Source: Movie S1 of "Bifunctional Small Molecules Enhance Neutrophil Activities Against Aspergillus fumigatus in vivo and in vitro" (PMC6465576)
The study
The authors use microfluidic devices and zebrafish larvae to test how compounds that join an antifungal part to a neutrophil-attracting formyl peptide affect the encounter between neutrophils and the mould Aspergillus fumigatus.

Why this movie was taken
It is the condition without compound in the chemotaxis-chamber device, for comparison with movies with compound. A. fumigatus conidia (spores) expressing cytosolic RFP (red) were loaded into the chamber, the square at right. Primary human neutrophils were loaded in a separate central compartment and can reach the fungus only through narrow migration channels about 600 µm long; a channel enters the chamber from the left. Greyscale is transmitted light. The paper stains neutrophils with Hoechst (blue), but no blue is evident in the first and last frames. Single panel, 10x objective, 37°C, 5% CO2. The printed clock runs from 0 to 1078 min (about 18 h); many frames are repeats, with about 87 distinct images. Scale bar 50 µm.

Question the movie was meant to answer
Without any added compound, do neutrophils enter the chamber, when and how many, and what happens to the fungus over time?

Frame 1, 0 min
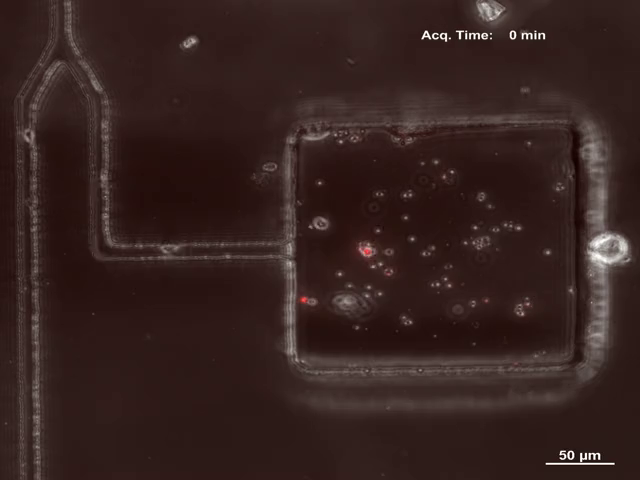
The chamber confronts a mould with human neutrophils that must find it from a distance. *Aspergillus fumigatus* conidia are airborne spores. In other work, dormant conidia are metabolically quiet and immunologically muted, because a rodlet protein layer and melanin cover the wall sugars; given warmth, water and nutrients, they swell over several hours, expose β-glucan, push out germ tubes and grow into hyphae. Neutrophils crawl up gradients of attractants such as formyl peptides, C5a and LTB4, then attack fungus by phagocytosis, oxidants and swarming. Here no formyl peptide has been added, so recruitment along the roughly 600 µm channels depends on whatever cues the fungus itself generates, or on random migration.

At the start, the fungus is still in spore form: small, rounded, refractile conidia lie singly and in clumps, with no germ tubes visible. Only a few show clear RFP, so most probably hold little cytosolic reporter, as expected of quiescent spores; weak signal does not mean they are dead. The first neutrophils may already be on their way: one cell-sized body lies in the far limb of the channel, another in the last stretch before the chamber, and a rounded body about 13 µm across sits just inside near the entrance wall. Size and place make them probable neutrophils, but without Hoechst signal or movement yet I cannot be sure. No contact with spores is evident.

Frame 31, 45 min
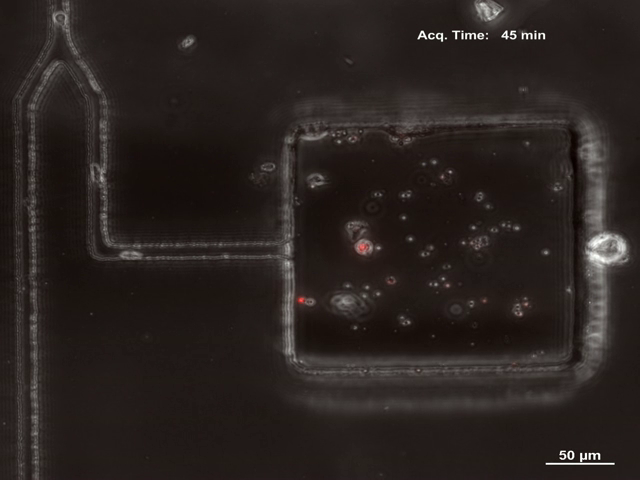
Neutrophils are already engaging the spores, well before any germ tube appears. By 15 min a cell of about 10–15 µm surrounds the brightest RFP-positive clump, and nearby conidia have been drawn in or lost from their places. The RFP stays with this cell as it rounds up, which suggests phagocytosis, although tight adhesion looks similar at 10x. By 30 min two elongated cells lie inside the chamber near the channel mouth; at 45 min one cell abuts the RFP-carrying cell and another sits near the upper left corner. Their shape changes and movement make them probable neutrophils despite the missing Hoechst. Two more cells occupy the channel at 45 min, one past the last bend toward the fungus.

The cell-sized bodies in the channel and just inside the chamber at 0 min have all left their places, so they were probably motile neutrophils too. Some cells therefore arrive without added peptide, but 15-min gaps cannot separate chemotaxis from random crawling. Persistent RFP suggests the engaged conidia have not been destroyed; most others remain untouched.

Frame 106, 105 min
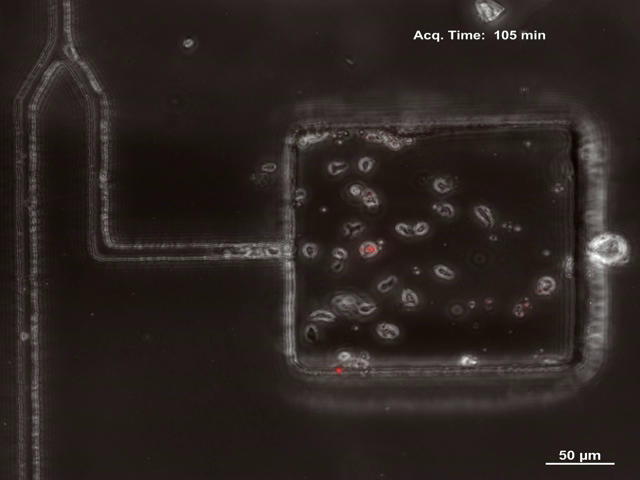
Neutrophil recruitment changes from a trickle to a flood. At 60 and 75 min only a few cells work in the chamber, and they are effective scavengers: conidial groups disappear along their routes, and one cell far from the entrance holds small bodies with faint RFP, consistent with phagocytosed spores. By 90 min more neutrophils crowd the entrance and follow one another down the channel. By 105 min roughly 25 are spread through the chamber, with others queued at its mouth.

This acceleration after first contact suggests that engaged neutrophils, the fungus or both now release attractant. In other work, LTB4 relays recruitment this way, but no mediator is measured here, and delayed arrival from the loading compartment could contribute. The cells are dispersed, not packed into a swarm.

Most free conidia have been gathered up, with no germ tubes visible. A second RFP-bright spore is enclosed by a cell at 90 min and probably carried about 50 µm by 105 min. Persistent RFP indicates capture, not proven killing.

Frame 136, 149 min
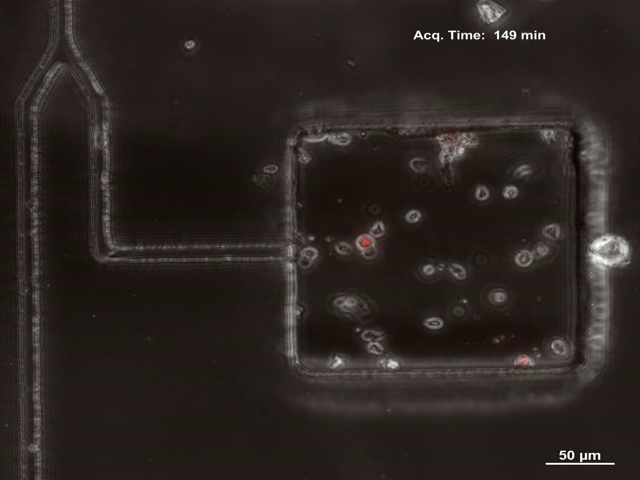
The neutrophil flood subsides and the cells inside reorganise around captured fungus. By 118 min the last stretch of channel has emptied, and only stragglers follow: one cell before the last bend and another by the fork at 118 min, and two in the channel at 149 min. Some 25–30 neutrophils remain in the chamber. Either the recruiting signal has faded or few responsive cells remain nearby; the movie cannot separate these.

A few neutrophils gather in a knot by 118 min, and by 134 min a group holding faint RFP packs against the upper wall. At 149 min it is a compact cluster with blurred cell borders. This looks like a small swarm around collected conidia, probably reinforced by local attractant, but most cells still roam singly.

Other neutrophils repeatedly touch the bright RFP carrier, which stays almost in place. Its RFP looks broader at 149 min, which could mean regrouped or swelling spores, leaking reporter or a focus change. The second bright spore probably rode about 130 µm along the lower wall by 118 min, roughly 10 µm/min, although a faint RFP spot already lay where it ended, so its identity is not certain. Germ tubes remain absent, so germination is not yet evident, but killing is unproven.

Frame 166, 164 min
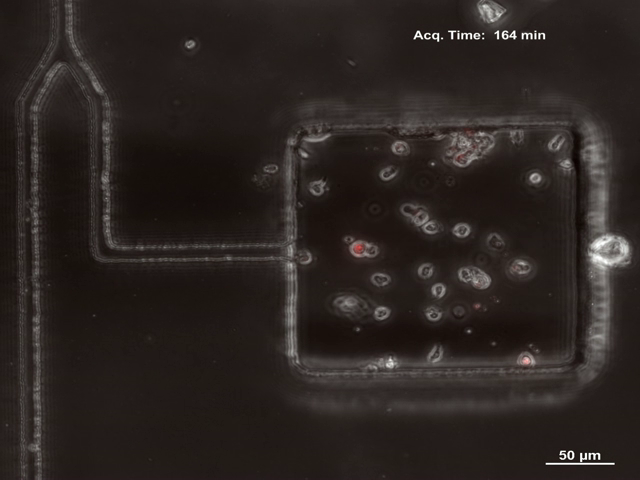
The neutrophils inside are consolidating their catch, with little reinforcement: the two cells in the channel at 149 min have left it by 164 min, no queue follows them, and some 25–30 cells occupy the chamber. The cluster on the upper wall reshapes from a hanging tongue into a broader, lobed mass about 35 µm across, with RFP now at its inner edge too. Its cells are therefore still crawling over one another and probably shifting captured conidia. Smaller contact groups form mid-chamber, one holding faint RFP. Short-range attractants or adhesion could hold them, but chance collisions are possible, and most cells still roam singly.

Several neutrophils now show faint internal RFP, so spore uptake is probably spread across many cells. The bright carrier moves only about 7 µm and keeps a companion; its RFP is compact again, which weakens the reading of leakage or swelling at 149 min. The carrier on the lower wall has stopped travelling. A little faint RFP material remains outside cells. Without germ tubes, the fungus appears contained, though killing remains unproven.

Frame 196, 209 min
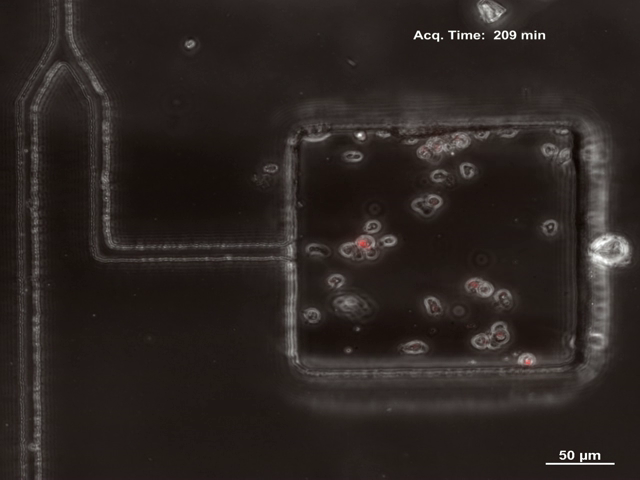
The swarm on the upper wall loosens without dispersing: it grows by 179 min, spreads along the wall by 194 min, and by 209 min is a short row of about five rounded neutrophils, still touching and still carrying faint RFP, with a few separate cells farther along. A weaker local attractant, once the spores there were enclosed, could explain the loosening, though it is not measured, and captured conidia still hold a core of cells.

Neutrophils meanwhile gather on the bright RFP carrier, which goes from one companion to about four or five cells touching it. That spore or its host probably still signals nearby, although adhesion could also hold visitors.

The faint RFP material left outside cells near the lower wall persists to 194 min and is gone at 209 min, when adjacent neutrophils contain RFP, so late scavenging is likely. With more cells showing internal RFP, the fungal load is now spread widely. No new column arrives, and the residents have not visibly declined. Germ tubes remain absent, but in other work *A. fumigatus* without neutrophils forms its first tubes only after about 7 h even in rich minimal medium [PMC7825634], so killing is still unproven.

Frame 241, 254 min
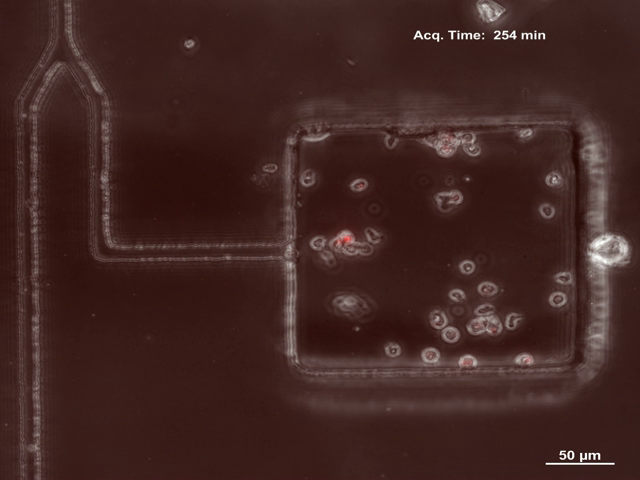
The resident neutrophils keep swarming in short, local bouts. On the upper wall, RFP-containing cells repack by 224 min, grow into a hanging mass by 239 min and shrink to a compact clump by 254 min. The site still attracts or holds cells, probably through captured conidia or pulses of a relay mediator such as LTB4.

A second cluster follows the same course near the lower wall. Neutrophils converge at 224 min, form a tight rosette about 30 µm across at 239 min, then loosen into a few RFP-bearing cells with separate neighbours. The bright RFP carrier loses visitors by 239 min and regains them by 254 min, drifting only about 13 µm toward the entrance.

Many cells now look rounded, perhaps pausing after uptake, but shape alone cannot show fatigue or death. Roughly 30 remain, and no new column arrives. The uniform RFP-channel rise is background, so brightness at 254 min says nothing about fungal growth; no germ tubes are evident.

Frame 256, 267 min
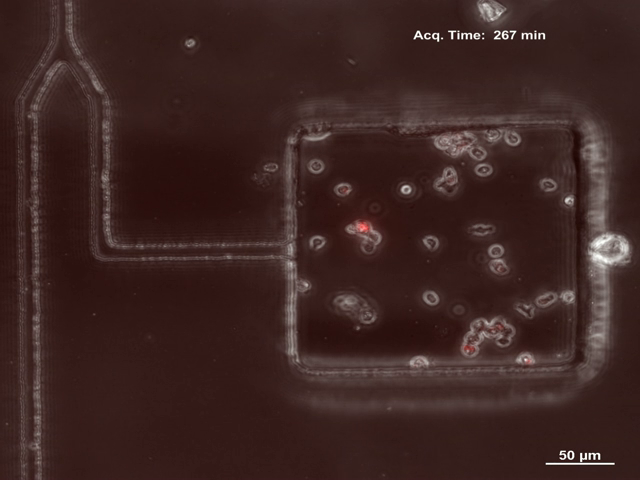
The neutrophils are still regrouping around captured spores, so the lull suggested by their rounded shapes at 254 min was not lasting exhaustion. Near the lower wall, the RFP-bearing pair and its scattered neighbours become an arched chain of about six touching cells. The RFP-rich cell at its end is probably the one that sat on the wall just below, so spore-laden cells may join clusters themselves, though the 13-min gap prevents certain tracking. Renewed local attractant could draw them together; adhesion after chance contact is the alternative.

On the upper wall the clump spreads sideways and gains neighbours. The bright RFP carrier, still with two or three companions, shifts about 15 µm away from the entrance, reversing its earlier drift.

Several neutrophils are elongated and clearly displaced, while two compact, highly refractile cells may be loosening from the surface or dying. Roughly 30 or slightly more remain, without a new column in the channel. RFP stays cell-associated and no germ tubes are evident: containment continues, killing unproven.

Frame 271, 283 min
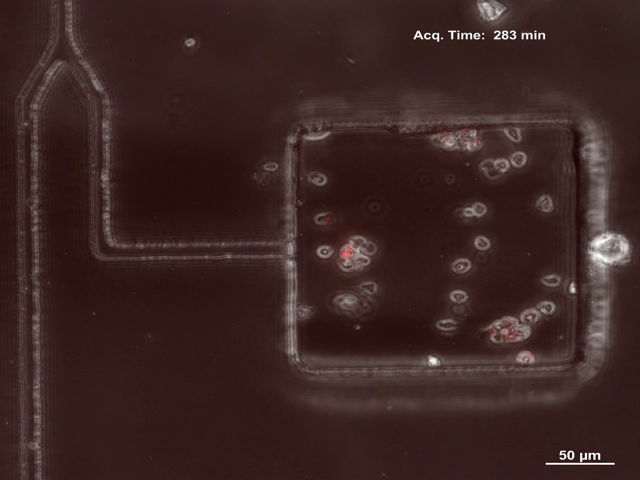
The neutrophils tighten their hold on the two main spore depots, now concentrating cells around both at once. Around the bright RFP carrier, two or three companions become a compact rosette of about five or six cells, roughly 30 µm across, and the RFP shifts about 20 µm back toward the entrance. Crawling neutrophils are probably dragging it as they pack in. Near the lower wall, the arched chain contracts into a dense oval cluster with RFP at several points, and two more neutrophils line up against it. Such convergence fits a short-range attractant released at each depot, though adhesion could also tighten existing contacts.

Meanwhile the clump on the upper wall flattens and loses neighbours, so the bouts there remain out of step with the others. The highly refractile mid-chamber cell is gone from its place, having moved, respread or lifted away; its death cannot be inferred. The channel brings no new cells. RFP remains cell-associated without germ tubes, still indicating containment, not proven killing.

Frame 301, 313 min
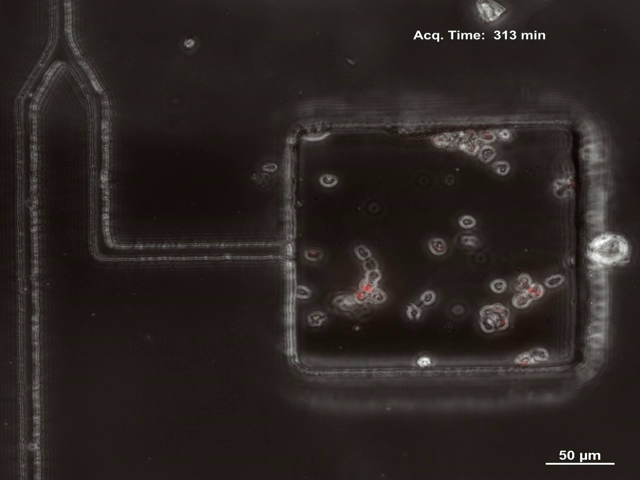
The neutrophils now move and divide their spore depots, so containment is mobile. The rosette around the brightest RFP holds to 298 min, then by 313 min that RFP lies about 30 µm nearer the lower wall, beside the blurred body there, with three neutrophils in single file behind it. Crawling cells probably carried the spores while neighbours followed a local attractant, though adhesion could have strung them out. The RFP now forms two adjacent spots, suggesting that the clump of conidia has loosened or been shared.

The lower-wall cluster stretches into two lobes by 298 min, then splits into a tight rosette and a looser group, each with RFP. On the upper wall, neutrophils first spread sideways, then rebuild a hanging chain. Another RFP-bearing cell or pair probably reaches the far wall.

No new column arrives and no germ tubes show. The uniform background drop at 313 min means dimmer RFP cannot be read as killing.

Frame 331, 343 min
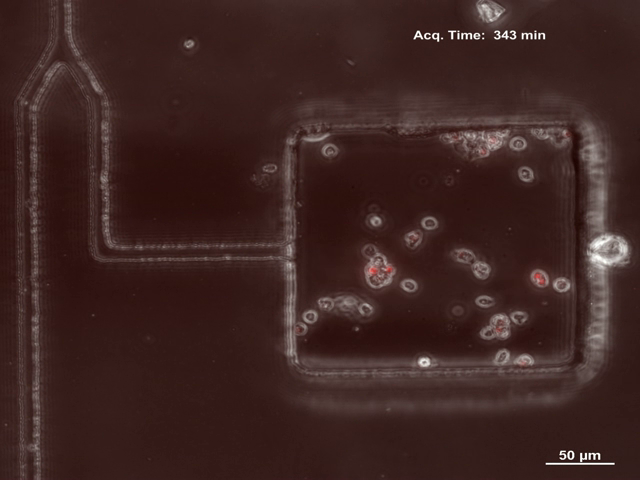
The neutrophils keep redistributing captured spores, now pulling some depots apart. The file of cells trailing the brightest RFP draws up by 328 min into a compact knot around it, and the depot moves about 20 µm back toward mid-chamber. By 343 min its RFP forms two spots roughly 13 µm apart within the rosette. That supports loosening or sharing of the spore clump between cells, although germination or leakage cannot be excluded at this resolution. The blurred body stays put and gains other visitors, so it was probably only a brief stop.

Toward the far wall, the looser group disperses and leaves one strongly RFP-positive neutrophil largely alone, while the nearby rosette opens and then reforms as a few cells around RFP. A bright depot therefore does not always hold a cluster. On the upper wall, two clumps merge into a dense hanging mass, consistent with renewed local attraction.

The channel remains empty and germ tubes are absent. RFP-channel background has risen again, so intensity says nothing about viability.

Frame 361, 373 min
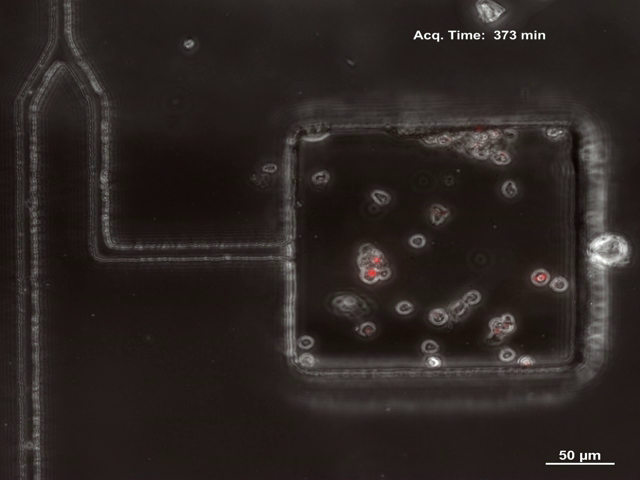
The neutrophils hold the main spore depot in place while working on it from within. By 358 min its rosette has opened into about six distinct lobes, and by 373 min it is packed tight again. Its two RFP spots turn from side by side to nearly one above the other, staying roughly 10 µm apart. This suggests that living cells crawl around each other with separate spore loads; an elongating germ tube should have widened that gap, though early germination inside cells cannot be excluded.

On the upper wall, the swarm hangs lower at 358 min, then spreads along the wall. A mid-chamber pair, one cell with faint RFP, has probably moved about 35 µm toward the lower wall, where a third cell lines up with it by 373 min. The blurred body loses its visitors, so it attracts them only briefly.

The strongly RFP-positive neutrophil near the far wall rounds up with one neighbour but no cluster. No column arrives and no hyphae appear: containment persists, killing unproven, and the background drop rules out judging viability from RFP.

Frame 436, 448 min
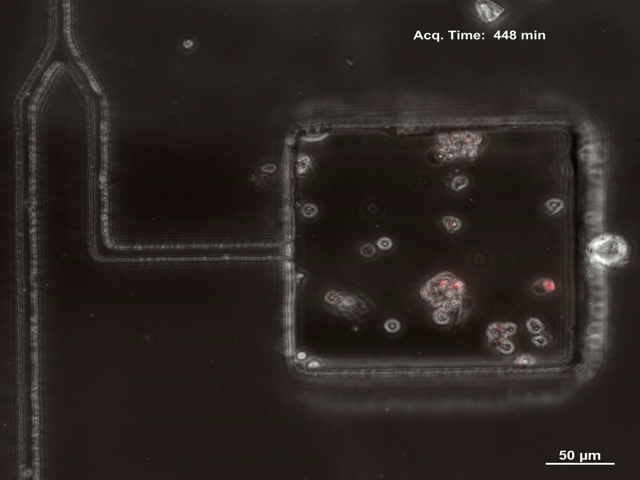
The neutrophils fuse two groups into one larger swarm around the brightest spore depot. The depot's rosette shifts only slightly to 418 min; by 433 min touching cells bridge it to a lower group, and by 448 min both form one mass roughly 35 µm across. The RFP moves about 50 µm in that last half hour, so crawling cells probably hauled the conidia, with local attractant or adhesion closing the gap.

The merger has a possible cost: one dim cell, left behind as the rosette pulled away, stays in place from 388 min and has probably died or stopped moving. The far-wall carrier also looks less refractile, with its RFP now off-centre, so it may be failing, though spreading or focus could explain this.

Upper-wall neutrophils repack into a compact clump. The two depot spots remain about 9 µm apart, arguing against rapid hyphal growth. A narrow RFP-poor structure edging the merged swarm could be a stretched cell or an early germ tube; I cannot tell. No column arrives.

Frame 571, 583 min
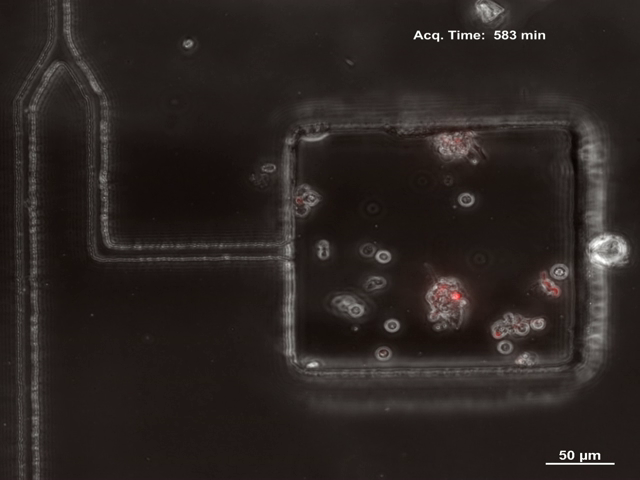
Some captured conidia have probably survived and are now germinating among the neutrophils. The first sign is in the far-side depot near the lower wall: one RFP spot stretches from about 6 µm at 448 min to 10 µm at 463 min, and a tapering streak points out of the group until a rounded neutrophil covers its end after 538 min. At the far wall, the sparsely attended carrier's RFP lengthens steadily from about 478 min, from 11 to 19 µm, and is bent and forked by 583 min. From 568 min, RFP-poor filaments project from the central swarm, reaching about 13 µm by 583 min, and from the upper-wall swarm. Polarised tip growth explains these shapes better than spore sharing. The narrow structure on the central swarm's edge stays about 20 µm long throughout, and the new filament leaves from the opposite side, so that structure was more likely a stretched cell or a stalled tube.

Neutrophils still respond: a mid-chamber cell with faint RFP crawls to the central swarm and merges with it by 523 min, and RFP-bearing cells gather on the entrance wall. But several others stay round and fixed for an hour or more, perhaps exhausted or dying, and no column replaces them. Containment is beginning to fail locally.

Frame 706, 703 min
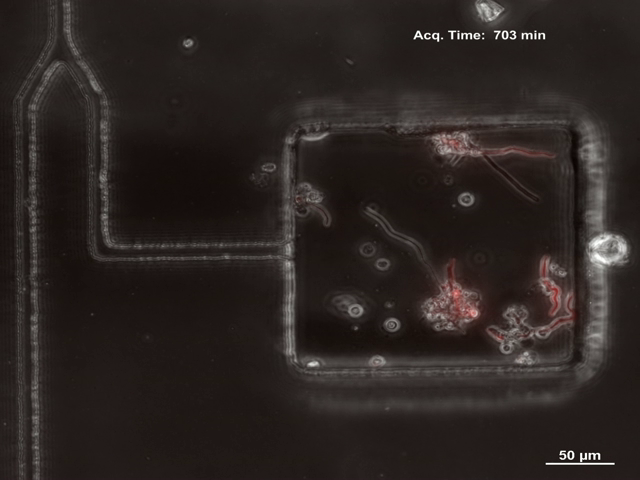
Containment now fails across the chamber: surviving *A. fumigatus* conidia have become hyphae that outgrow the neutrophils holding them. The filament leaving the central swarm lengthens from about 13 to 75 µm, fairly steadily at 0.5 µm/min, as expected of polarised tip growth. This confirms germination there. Two hyphae leave the upper-wall swarm, and the RFP-positive one, only a stub at 598 min, reaches about 50 µm. From the far-side depot an RFP-positive hypha emerges beyond the rounded neutrophil at its tip by 598 min, leaving that cell behind as a collar. Others extend along the far wall, from the entrance-wall group by 658–673 min and from a second RFP-positive site in the central swarm by 673 min.

RFP-poor hyphae grow as vigorously as bright ones, so weak reporter did not mean death. Neutrophils stay packed around hyphal bases and leave most tips bare; a filament this long cannot be engulfed. A motile cell near the lower wall is gone by 643 min, having joined one of the two nearby clusters or left focus. Many free cells stay rounded and nearly fixed, and the channel supplies no replacements. Swarming did not sterilise the depots. It may have delayed some spores, but without neutrophils first tubes came at 7 h and the last at 18 h in other work [PMC7825634], so this timing alone does not show delay.

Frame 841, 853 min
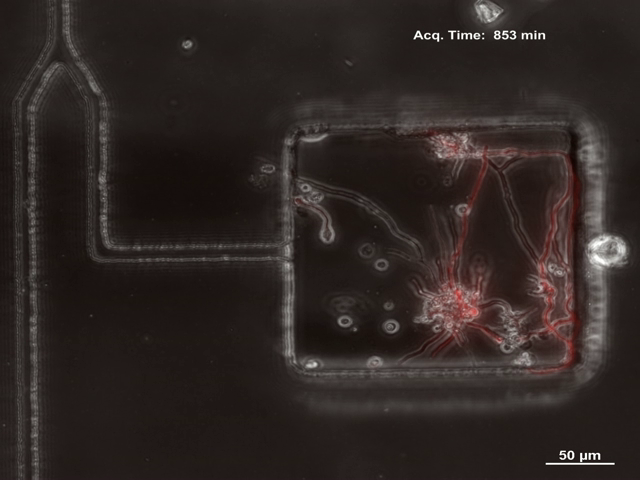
The fungus now escapes from nearly every depot, shifting from a few hyphae to a spreading network, although one neutrophil still holds a tip. From about 778 min, many short hyphae emerge from the central swarm, and by 853 min they radiate from most of its edge. Many captured conidia had therefore stayed viable, although branching could add tips; germination is asynchronous even without neutrophils [PMC7825634].

The swarm's leading RFP-positive hypha gains about 85 µm, rising from roughly 0.4 to 0.6–0.7 µm/min and growing past a rounded neutrophil without stopping. The RFP-poor filament reaches the entrance-wall group by 763 min. An upper-wall hypha bears a side branch by 808 min, while its RFP-positive neighbour turns along the far wall.

The exception is the entrance-wall hypha, already slow at about 0.2 µm/min. Between 748 and 763 min a neutrophil with pseudopods arrives at its bare tip, trails a thin arm at 778 min and rounds up around the tip; the hypha then gains only about 3 µm by 853 min. Neutrophils pause tips this way in other work [PMC5261818], and contact probably stalls this one. No free resident cell leaves its place, so it is probably a late arrival, perhaps the cell seen in the distant channel at 733 min and near the fork at 748 min. Most free neutrophils remain rounded and nearly fixed.

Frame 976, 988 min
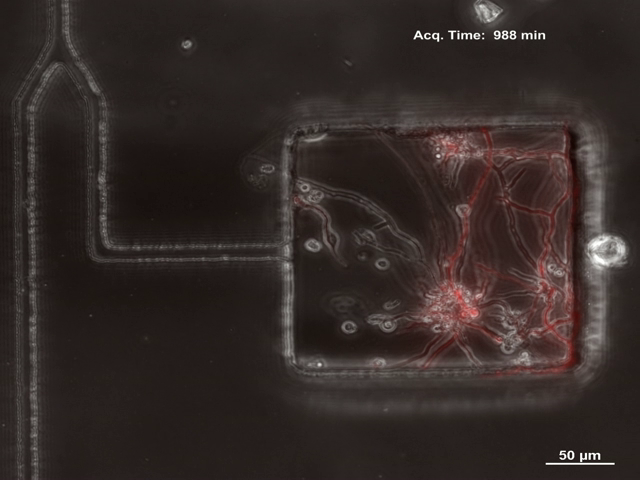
The fungus is turning separate hyphae into a branched, space-filling mycelium, while a few late neutrophils enter without stopping it. An RFP-positive branch buds from a far-wall hypha by 913 min and meets an upper-wall filament by about 973 min; contact does not prove fusion. Two RFP-poor hyphae also sprout side branches, so older segments are setting up new growing tips. RFP-poor filaments from the central swarm reach the upper wall by about 958 min, at roughly 0.6 µm/min.

The entrance-wall hypha escapes the neutrophil wrapped around its tip. A narrow tip pokes past the cell by 898 min and gains about 16 µm by 988 min, close to its pace before contact, while the cell stays behind as a lump on the hypha's flank. In other work, tips paused by neutrophils resume by forming new tips that avoid the contact point [PMC5261818]; whether this is a new tip or the old one cannot be resolved here.

A neutrophil in the last stretch of channel at 868 min is followed by a motile cell inside at 883 min; another is in the channel at 898 min, and by 913 min two elongated cells lie inside. One settles beside a hypha and a rounded neutrophil, and a further cell appears at the mouth by 973 min. Hyphal products or host relay signals may draw them, but random crawling remains possible, and this trickle is no second flood.

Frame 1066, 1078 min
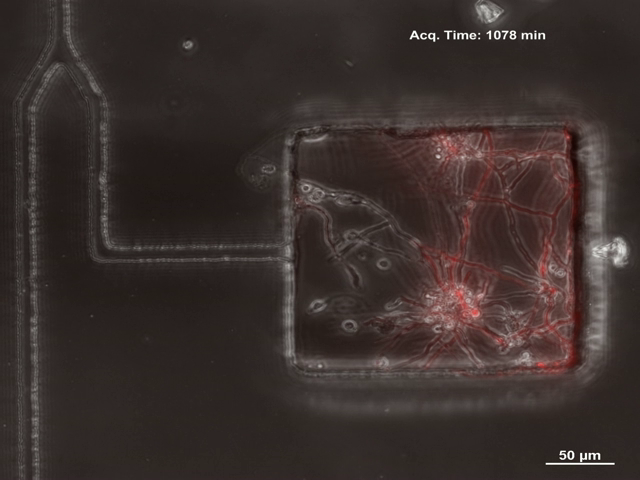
Without added compound, the late neutrophils arrive too late to stop the mycelium. After the channel had looked empty, about four cells line it at 1048 min. By 1063 min it is clear again, with a new rounded cell inside, another on the RFP-poor filament near the entrance wall, and probably a third against that wall. Hyphal products or relayed host signals may have called them, but this is a small pulse facing filaments too long to engulf. A recent arrival still crawls: the rounded cell near the mouth leaves by 1003 min, probably for the neighbouring hypha. Others fail. The neutrophil left on the flank of the entrance-wall hypha turns dark by 1003 min and is only remnants by 1018 min, so it probably lysed, and one beside the central swarm turns dark and ill-defined by 1078 min.

The fungus keeps knitting its network. The far-wall branch passes beyond the filament it met, so it did not simply stop and fuse there. Further RFP-positive growth bridges the far-side depot, central swarm and RFP-poor filament. That filament's side branch gains roughly 45 µm, while the freed entrance-wall hypha gains about 17 µm, as slowly as before. Neutrophils thus captured spores and briefly held at least one tip, but did not sterilise the fungus; any delay of germination remains unmeasured.

